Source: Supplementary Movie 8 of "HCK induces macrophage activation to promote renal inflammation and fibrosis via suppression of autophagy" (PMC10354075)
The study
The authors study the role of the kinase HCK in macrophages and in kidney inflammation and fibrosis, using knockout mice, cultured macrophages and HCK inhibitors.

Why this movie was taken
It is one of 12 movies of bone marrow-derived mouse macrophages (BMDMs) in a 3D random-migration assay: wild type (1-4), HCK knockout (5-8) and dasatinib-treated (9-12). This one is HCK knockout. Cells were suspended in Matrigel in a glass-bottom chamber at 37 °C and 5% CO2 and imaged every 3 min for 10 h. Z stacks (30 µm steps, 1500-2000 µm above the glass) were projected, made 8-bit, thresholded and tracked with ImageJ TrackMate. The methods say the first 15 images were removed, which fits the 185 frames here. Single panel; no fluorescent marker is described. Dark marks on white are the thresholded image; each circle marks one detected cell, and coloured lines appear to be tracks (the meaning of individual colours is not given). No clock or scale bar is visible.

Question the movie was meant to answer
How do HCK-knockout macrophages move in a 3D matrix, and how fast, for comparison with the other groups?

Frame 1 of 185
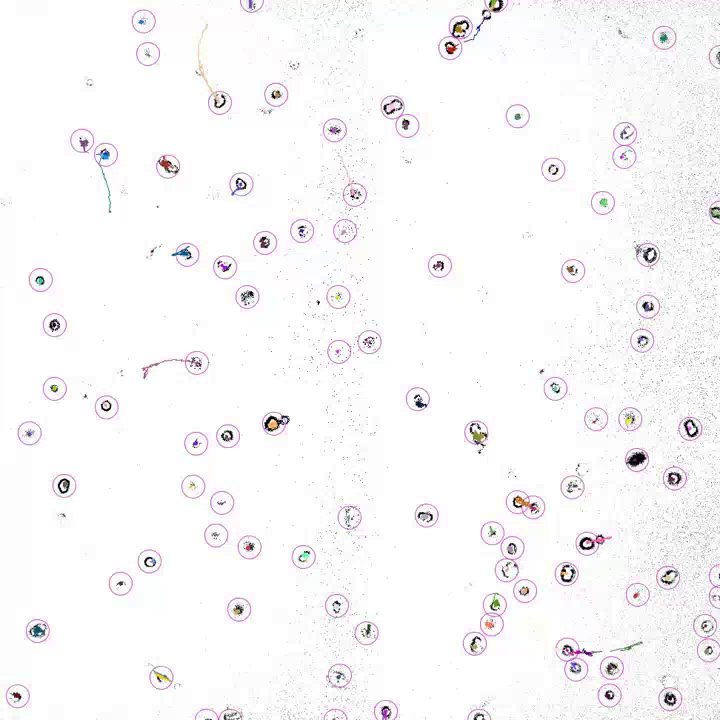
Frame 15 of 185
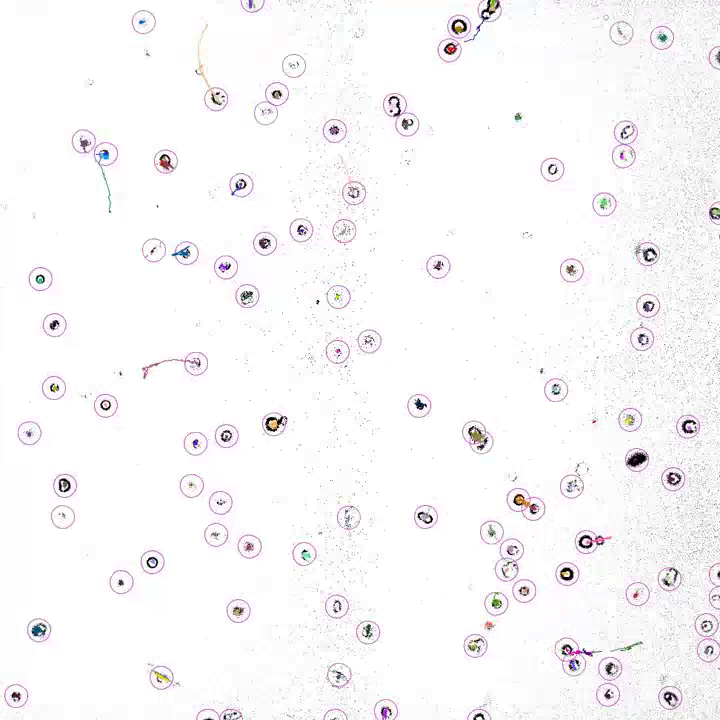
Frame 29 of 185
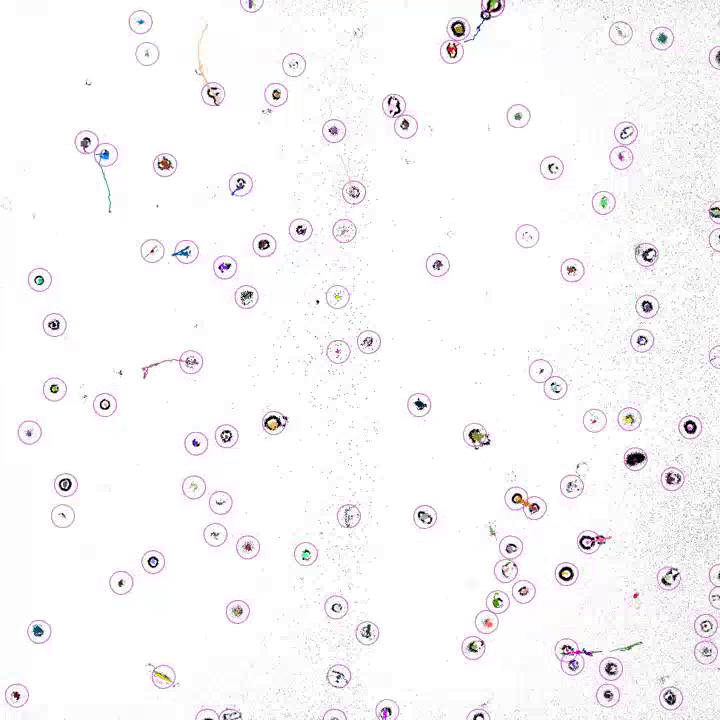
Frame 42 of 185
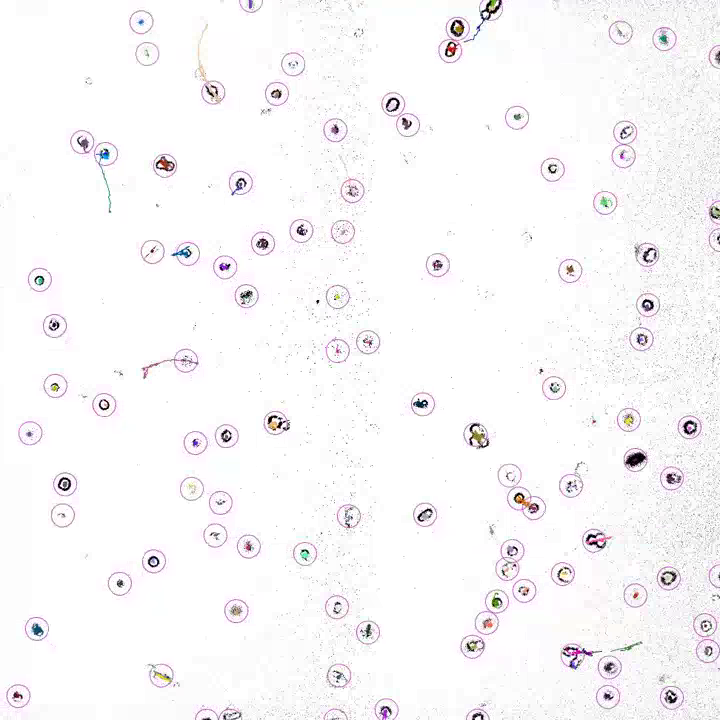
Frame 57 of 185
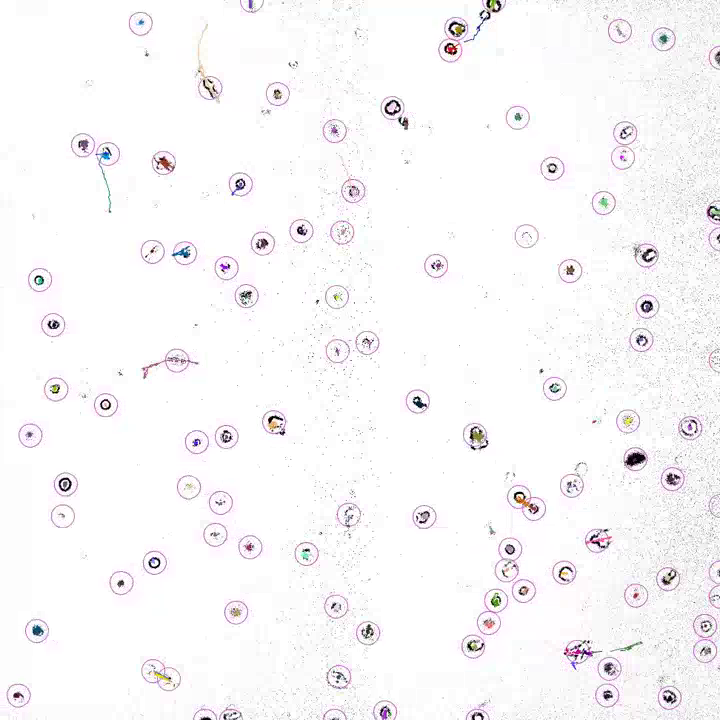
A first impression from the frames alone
Speed depends on ground history: slow on new gel, fast back and forth over used ground, intermediate on new ground after the reversal. Seen: this macrophage needs about 5 h to creep outward. It then slides back nearly three body widths in about 50 min and turns. It retraces the same line several times faster than its first advance, and slows again after passing its earlier farthest point, though not to the first-run rate. The ratios are rough readings from contact-sheet positions. Established: mesenchymal macrophages in dense Matrigel are limited by opening the matrix. Inference: the cell made a channel, and beyond it grip rather than gel opening sets the pace. The faster second advance on new ground could mean the cell had switched state (protease, polarity or myosin) as well as reusing a path. This would separate the cost of opening gel from the cost of traction within one HCK-null cell.

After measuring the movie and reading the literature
One macrophage runs faster on retraced ground
One mouse macrophage lacking HCK crept through gel, ran back and forth over the same line several times faster and slowed again on fresh gel, but none of five other reversing cells showed that whole pattern consistently.

Limits first: the cause is untested. The images are thresholded projections, so no channel, matrix or depth can be seen, and no protease test exists. The one test available, the same comparison in other cells, mostly went against a general rule: the full slow-fast-slow pattern was shown by 0 of 5 other reversing cells.

A macrophage in gel may be slow because it is weak or because it must open the gel. A cell that retraces its path could help tell these apart. In the one cell reported, the motion is real. It advanced 75 µm at 0.27 µm/min, went back 60 µm at 1.18, retraced 68 µm at 1.41, and continued 56 µm at 0.48 (µm inferred from the 40 µm circle). On the same stretch, 9 of 10 repeat crossings beat the first pass and one was equal. Circle and cell mark agree, and stage drift is too small to matter.

Two details weaken the first reading. While moving in the first advance (frames 51-70) the cell already went at 0.52 µm/min, so the 'intermediate' later speed is probably normal travel on new gel without long pauses. And the first 12 µm of new ground was crossed as fast as used ground (1.33 µm/min), so slowing does not begin exactly at the old edge.

Among the five other cells (two in this movie, two in KO movie 7, one in WT movie 1), repeat passes were at least twofold faster every time in 1, on one of two passes in another, only 1.2-1.5 times faster in two, and slower in one. When they left used ground for new, they slowed in 1 of 3 exits and sped up in 2. A sixth cell, which never reversed, rose from 0.02 to 0.48 µm/min on new ground. Motility therefore also changes with time or context. My shuffled-step test favoured the claim in the target and 3 of 5 cells, but it counts standing still before departure as new ground, so I no longer rely on it.

A dark arc lay on the target's route from frame 1 and 45 min of recording was removed, so its first ground may not have been fresh. I put path reuse contributing in this cell at about 0.5, and an unrelated burst at about 0.4.

The paper plots only velocity per cell (Fig. 3F); the text and review passages I read do not mention retracing, and a text search of the supplement found no match. The nearest known result is faster movement on cell-conditioned surfaces and oscillation within visited ground (PMC8257581). What is left as new is one suggestive within-cell case in Matrigel. Raw coordinates from all 12 movies and matrix imaging would decide it.

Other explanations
1. Motility burst unrelated to ground (fast phase fr 106-137 happens to fall between slow phases). For: speed rises on new ground in KO7 (582), WT1 (489) and KO8 (354); target was chosen because it looked striking. Against: fast phase lies close to the old limits and runs both ways. About 0.4. 2. Adhesive footprint rather than a hole (PMC8257581): a form of path reuse, not separable here. 3. Elastic or tail recoil for the slide. Against: it lasts 51 min and is followed by an equally fast forward run. Below 0.05. 4. Shape state: outline aspect 1.22-1.47 with no clear switch at the reversal; protease, polarity and myosin untested. 5. Ground not fresh: a dark arc near (196,72) on the route is there from frame 1, and the first 15 images (45 min) were removed; this weakens 'new gel' for the first advance. 6. Swap, drift or repeated frames: not supported. 7. Depth change altering projected speed: cannot be excluded, especially after fr 160.

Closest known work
Nearest: PMC8257581 (opened, passages). Motile cells on 1D/2D patterns leave long-lived footprints, oscillate inside visited ground and overshoot its edge; instantaneous speed is larger on substrate conditioned by earlier cells. Same: own history shapes movement and eases it. Different: patterned surfaces, not a macrophage in 3D gel; no significant speed variation inside the visited domain. PMC9110550 (opened, passages): laser-cut collagen tracks; discusses proteolytic paths matching cell size and higher migration efficacy in continuous narrow spaces; fibrosarcoma. PMC10729874 (opened, passages): confinement speeds breast cancer cells and the speed persists after leaving, as the brief overshoot here might. PMC8956187 (opened, passages): single cells remodel fibres that guide cells; no retrace speeds in the passages seen. PMC6167950 (abstract only): macrophage mesenchymal mode needs proteolysis in stiff matrix. Left as new: one within-cell first-pass against repeat-pass comparison in a macrophage in Matrigel; not found in 8 searches, which cover titles and abstracts only.

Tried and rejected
Withdrawn as support: the shuffled-step test. It gave visited/new ratios (p) of 2.6 (0.003) target, 3.9 (<0.001) KO7 582, 1.6 (0.18) KO8 587, 3.8 (0.011) KO7 361, 0.9 (0.41) KO8 196, 2.4 (0.003) WT1 489. But it counts time spent still before departure and at the edges as 'new ground', which inflates it: KO7 361 and WT1 489 are only about 1.5 and 1.2 times faster by run speed. First ring detector lost the cell where its line crosses the circle; replaced by a guided path. Automatic screening gave many swaps in crowded movies. WT1 (436,547) dropped, my track left the cell after fr 156. Limits of kept cells: KO7 (582) scores are low after fr 172, where it meets a neighbour; for KO8 (196) the first track strayed at about fr 76-105 and the stricter retrack was not checked by eye; WT1 (489) starts beside another cell. Elongation showed no clear state switch.

